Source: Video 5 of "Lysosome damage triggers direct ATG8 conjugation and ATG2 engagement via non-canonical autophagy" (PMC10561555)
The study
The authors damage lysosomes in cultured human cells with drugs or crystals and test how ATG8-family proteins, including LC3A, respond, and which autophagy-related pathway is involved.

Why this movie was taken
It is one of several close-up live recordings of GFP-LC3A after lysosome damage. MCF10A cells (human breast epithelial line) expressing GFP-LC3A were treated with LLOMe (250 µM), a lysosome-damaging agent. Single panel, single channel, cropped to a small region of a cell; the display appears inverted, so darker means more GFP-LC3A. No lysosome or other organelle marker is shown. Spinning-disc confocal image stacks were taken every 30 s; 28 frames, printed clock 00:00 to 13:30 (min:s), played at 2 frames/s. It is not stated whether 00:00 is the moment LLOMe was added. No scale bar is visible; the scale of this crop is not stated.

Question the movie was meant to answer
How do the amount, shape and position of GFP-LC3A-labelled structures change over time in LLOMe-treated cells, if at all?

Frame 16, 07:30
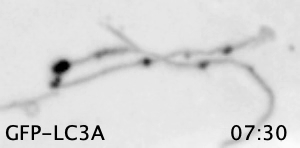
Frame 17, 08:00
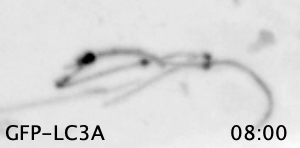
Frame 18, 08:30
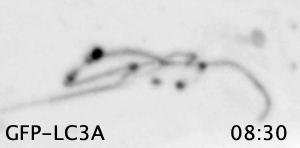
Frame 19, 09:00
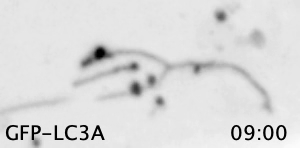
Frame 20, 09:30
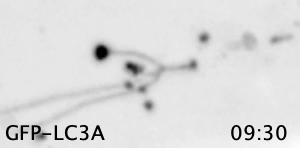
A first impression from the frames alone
The network starts shortening from both ends before the left neck breaks. At 06:30 to 07:30 the bent tubule runs to the crop edge. At 08:00 and 08:30 it seems to end inside the region, and at 09:00 its end is farther back still, with a slightly denser tip. The dense lobe is already moving toward the crossing at 08:00 and the root follows at 08:30. The neck is lost only at 09:00 and the network collapses by 10:00. This order fits a change in the balance of forces, such as weaker outward pull or stronger inward pull, with fission as a later consequence. The notes focus on fission at the neck. The tip may instead have left the imaged depth or lie partly behind the clock label, and motor switching is inference.

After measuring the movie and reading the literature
Tubules pull back before the network breaks up
In one damaged-lysosome cell (one network), two tubule ends and a dense lobe drew inward about a minute before a thin connection fully disappeared, but that connection dimmed in the same half-minute and other tubules stayed long, so this looks like ordinary tubule movement followed by break-up rather than a switch of the whole network.

Cause cannot be tested in this movie: it has no motor or microtubule marker, is cropped, and is sampled every 30 s. What can be tested is order, in one network.

After LLOMe, a GFP-LC3A network in Video 5 spreads and then collapses into one dense body. The first reader proposed that it shortens from both ends before its left neck breaks.

In part it does. In the strip below the printed clock, the bent right-hand tubule is plainly present at 06:30-07:30 and absent from 08:00, while the rest keeps its contrast. A second right-hand branch, far from any label, shortens from x 250-260 to 210 in the same interval. The lobe moves from x 61 to 87, then 96 and 100, when a neighbouring object has not moved in x. The root follows: 49, 55, 64, 75. The neck is above background at 08:00 and 08:30 and lost at 09:00.

Several measurements go against the causal story. The neck fell from 113 to 20 contrast units in the very interval when shortening began. Left tubules still reach the crop edge in 6 of 6 frames from 07:30 to 10:00, so it is not the whole network. Other links are also lost at 09:00. The slight inward shift of the bend is matched by the neighbouring object.

Withdrawal is also ordinary here: three earlier tubule ends or arms withdrew or vanished without collapse, and Video 4 tubules shorten and regrow. Of three break-ups with frames before them, two show some shortening first (Video 5; Video 6, 16 px) and one does not (Fig. 2 G i). I favour local, probably microtubule-guided movements followed by scission (about 60%); a force change over the right-hand part remains possible (about 22%).

The paper reports dynamic tubules, scission and a need for microtubules; the passages read give no order. Fig. 2 G iii shows this event rotated. By eye its panels are 08:00, 09:00, 09:30 and 10:00, though labelled 0, 30, 60 and 90 sec; it omits 08:30, when the neck is still continuous. The figure alone cannot show the order.

Opposed extension and retraction of LLOMe-induced, LAMP1-negative tubules is published for LRRK2-dependent tubules (PMC12459091). This adds one example of order, useful as a reason to film faster and uncropped, not evidence of a new mechanism.

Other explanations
1) A change in force balance over the connected right-hand network (less outward or more inward pull), with breakage as a consequence: about 22%. For: synchronous start in two branches, lobe and root (n = 1) before complete neck loss; the shoulder of the bend moves inward, x 250.6 to 240.4 at y 70. Against: left tubules remain long in 6 of 6 frames; the inward shift of the bend is matched by the neighbouring grey object (-9 px by frame 19), so it may be local flow or drift; neck dimming is simultaneous. No motor or microtubule marker: untested.
2) Unseen scission first (distal part cut off outside the crop or between frames, or neck already functionally broken at 08:00), with shortening as the release: about 13%. For: 30 s sampling; neck at only 20 then 14 units; free puncta are already present at 08:30. Against: no distal fragment is visible below the label at 08:00; the neck ridge is above background at 08:00 and 08:30.
3) Focus, label or crop artefact: about 5%. Against: the region below the label empties while tubule contrast is kept, and a second branch far from the label also shortens. The caption says stacks were taken but not whether the shown image projects the full stack, so a local depth change of one end is not fully excluded.

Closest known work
Nearest opened: PMC12459091 (passages read). LLOMe-damaged lysosomes; JIP4 extends and RILPL1 with dynactin/dynein retracts LAMP1-negative tubules, called metastable, with fission on microtubules. Same: damaging agent, LAMP1-negative tubules, extension, retraction and fission. Differs: LRRK2-dependent, LRRK2-transfected cells, hours of LLOMe; the source paper's tubules do not fall with an LRRK2 inhibitor. What is left as new: only the order, in one branched LC3A network, of end shortening before complete neck loss. PMC4021352 (opened): states that motor-generated longitudinal tension aids fission; different organelles. PMC11188082 (search result only): preprint of PMC12459091. PMC5576516 (search result only): friction-driven scission of elongating scaffolded tubes, which would put scission with elongation. PMC7156633 (search result only): kinesin-1 in scission of endosomal tubules. PMC10561555 (opened): source paper.

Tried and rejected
Label occlusion of the bent tip: rejected using rows below the label. Global focus loss: rejected by kept contrast. Drift as cause of the lobe's move at 08:00: rejected by template matching of a grey neighbour (0 px in x); the same test weakens the inward shift of the bend as evidence of pulling. The first drift tracker jumped between objects and was replaced by a check. The automatic elbow value at frame 18 (296) caught an edge spot; the ridge fit of a check replaces it. Tip y of 121 at frames 14-18 is the mask limit, so no retraction speed was derived. Figure files were not in the sandbox (a check returned nothing), so figure matching is by eye. No physical scale was assigned.

